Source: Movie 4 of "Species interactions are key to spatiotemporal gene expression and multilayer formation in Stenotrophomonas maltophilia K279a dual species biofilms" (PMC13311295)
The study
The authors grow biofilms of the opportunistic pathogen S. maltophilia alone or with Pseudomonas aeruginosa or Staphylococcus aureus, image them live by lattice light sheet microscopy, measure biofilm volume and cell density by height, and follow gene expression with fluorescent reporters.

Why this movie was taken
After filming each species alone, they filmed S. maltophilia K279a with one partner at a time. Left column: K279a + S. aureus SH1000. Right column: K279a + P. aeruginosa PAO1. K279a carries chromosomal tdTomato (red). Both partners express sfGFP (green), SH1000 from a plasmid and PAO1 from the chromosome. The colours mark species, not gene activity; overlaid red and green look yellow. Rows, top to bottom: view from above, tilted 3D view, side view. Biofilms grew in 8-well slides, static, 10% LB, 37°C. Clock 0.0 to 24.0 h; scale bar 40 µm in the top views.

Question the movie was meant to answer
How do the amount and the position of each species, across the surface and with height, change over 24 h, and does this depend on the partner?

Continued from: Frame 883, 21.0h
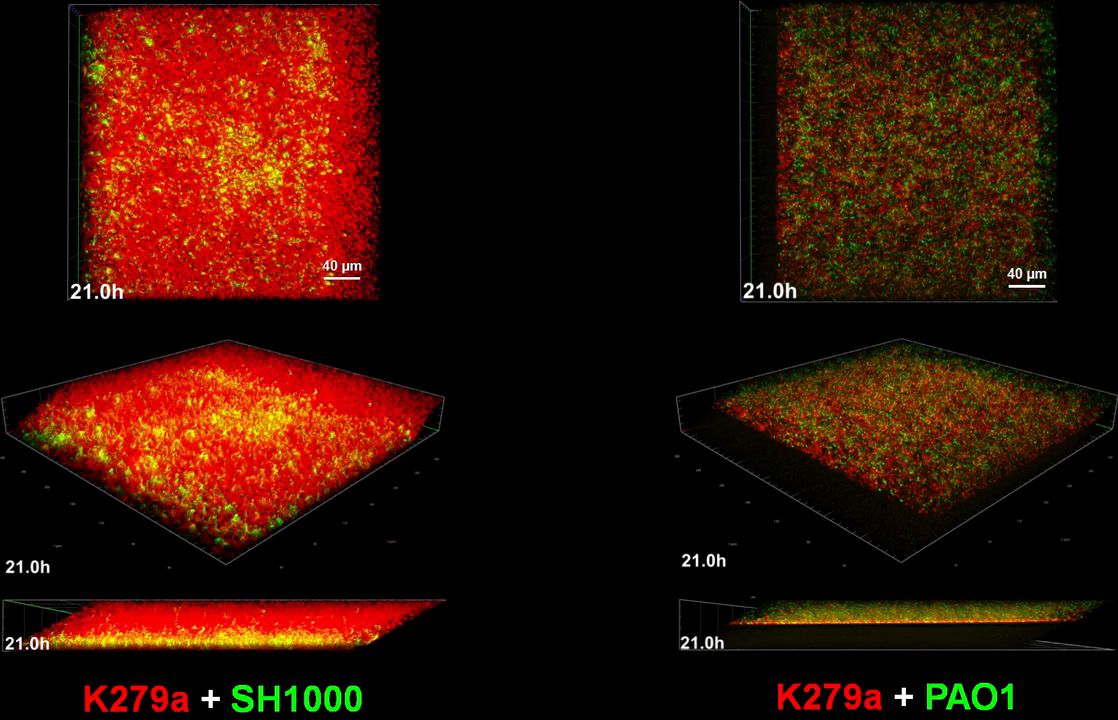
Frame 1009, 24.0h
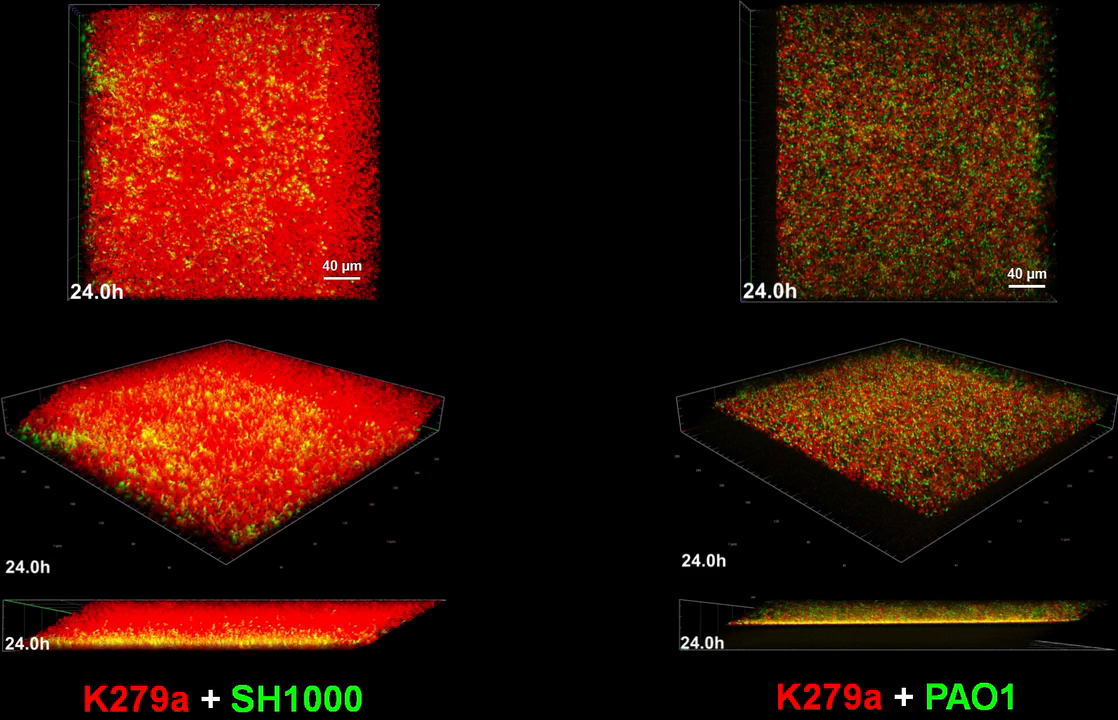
K279a ends the day dominating the SH1000 community. Its band stays dense to the top of the imaged volume and brightens only slightly more, partly because the display is near its limit. SH1000 continues to decline: seen from above, its signal falls by about a quarter from 21.0 h, and its thin, patchy basal layer now weakens slightly too. Continued displacement, detachment, death or dimmer sfGFP could each explain this. The SH1000-rich central region gives way to other patches, yet broad SH1000-rich areas carry over between time points slightly better than before, while the individual cells are still reshuffled. Dense K279a may therefore be slowing the cocci without anchoring them.

With PAO1, both species become more concentrated at the glass. K279a's basal signal keeps rising, and PAO1's, nearly level until 22.0 h, rises by about half by 24.0 h, most steeply from 23.0 h. PAO1 signal in the space above falls slightly over the same hours. PAO1 cells probably settle or attach from that haze, with basal growth or brighter sfGFP per cell as alternatives. The species remain intermixed, without a dense upper K279a band. Partner identity thus accompanies two different architectures, although unequal starting densities prevent attributing this to the partner alone.

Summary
Two species share a static well, where attachment, motility, growth and dispersal set who occupies which height. With SH1000, sparse cocci and largely suspended K279a gave way by 1.0 h to a K279a carpet, with SH1000 building above it from 1.5 h. K279a then populated the space above (5.0–6.0 h), formed a dense band from 7.5 h and reached the top of the imaged volume by 9.0–9.5 h, probably by growth aided by better oxygen supply. SH1000's layer was thickest at about 7.5–9.0 h, thinned at 10.0–10.5 h and brightened at 15.0 h. The K279a band dipped briefly at 14.0–14.5 h, then rose continuously; by 24.0 h SH1000 was a declining, patchy basal layer overlapped by K279a.

With PAO1, both species added cells to an already crowded base by 0.5 h, then basal PAO1 dimmed sharply by 1.5 h. PAO1 clumps appeared between 2.0 and 2.5 h, faded from 7.5 h and were mostly gone by 12.0 h. K279a's carpet faded until about 6.0 h and then recovered slowly. A mixed haze filled the shallower imaged space above the glass, and PAO1 at the glass rose again after 22.0 h.

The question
Partly answered. Position clearly differs between the pairs. With SH1000, K279a comes to dominate the upper volume while SH1000 stays basal (12.0 and 24.0 h side views) but reshuffles across the surface. With PAO1, the species stay intermixed from 12.0 h without a dense K279a band, after transient PAO1 clumps (3.5 h). K279a alone also builds a thick layer after about 10 h in the study's monoculture film, so what needs explaining is its weaker upper growth beside PAO1. Earlier work found over 80% less K279a volume with PAO1 at 24 h (PMC10714729). K279a signal rises several-fold after its early minimum in both pairs, but ends far lower beside PAO1. Amounts remain approximate because brightness is not cell number, the display nears saturation late beside SH1000 and projections overlap. Unequal starting densities, different imaged heights above the glass and one field per pair prevent attributing the difference to the partner alone.

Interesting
First, K279a's position and anchoring differ between partners. Beside PAO1 at 18.0–21.0 h, the glass is richer in K279a than the haze above. K279a there keeps much of its fine pattern from one half-hour to the next, while PAO1 does not. Beside SH1000, K279a's pattern is replaced each time, so its band may be largely swimming or loosely held cells. Confidence is moderate; faster imaging, washing, oxygen microsensors and matched inocula would test it.

Second, PAO1 clumps appear within half an hour, several hold position for hours, then they fade while PAO1 signal above the glass stays level. PAO1 alone shows no such clumps in the monoculture film. Settling or aggregation followed by loosening fits, but a denser inoculum could matter as much as K279a. I am confident of the sequence, not the cause. Matched inocula and matrix or dispersal mutants would separate these.

Third, non-motile SH1000 is reshuffled every half-hour from 2.0 h beside K279a, but alone it forms a nearly closed, stable layer. Swimming K279a might dislodge or carry the cocci, as PAO1 carries S. aureus in other work (PMC9849799), or K279a might weaken their attachment while currents move them. The difference is clear, its cause uncertain. Non-flagellated K279a and tracer beads at shorter intervals would test this.

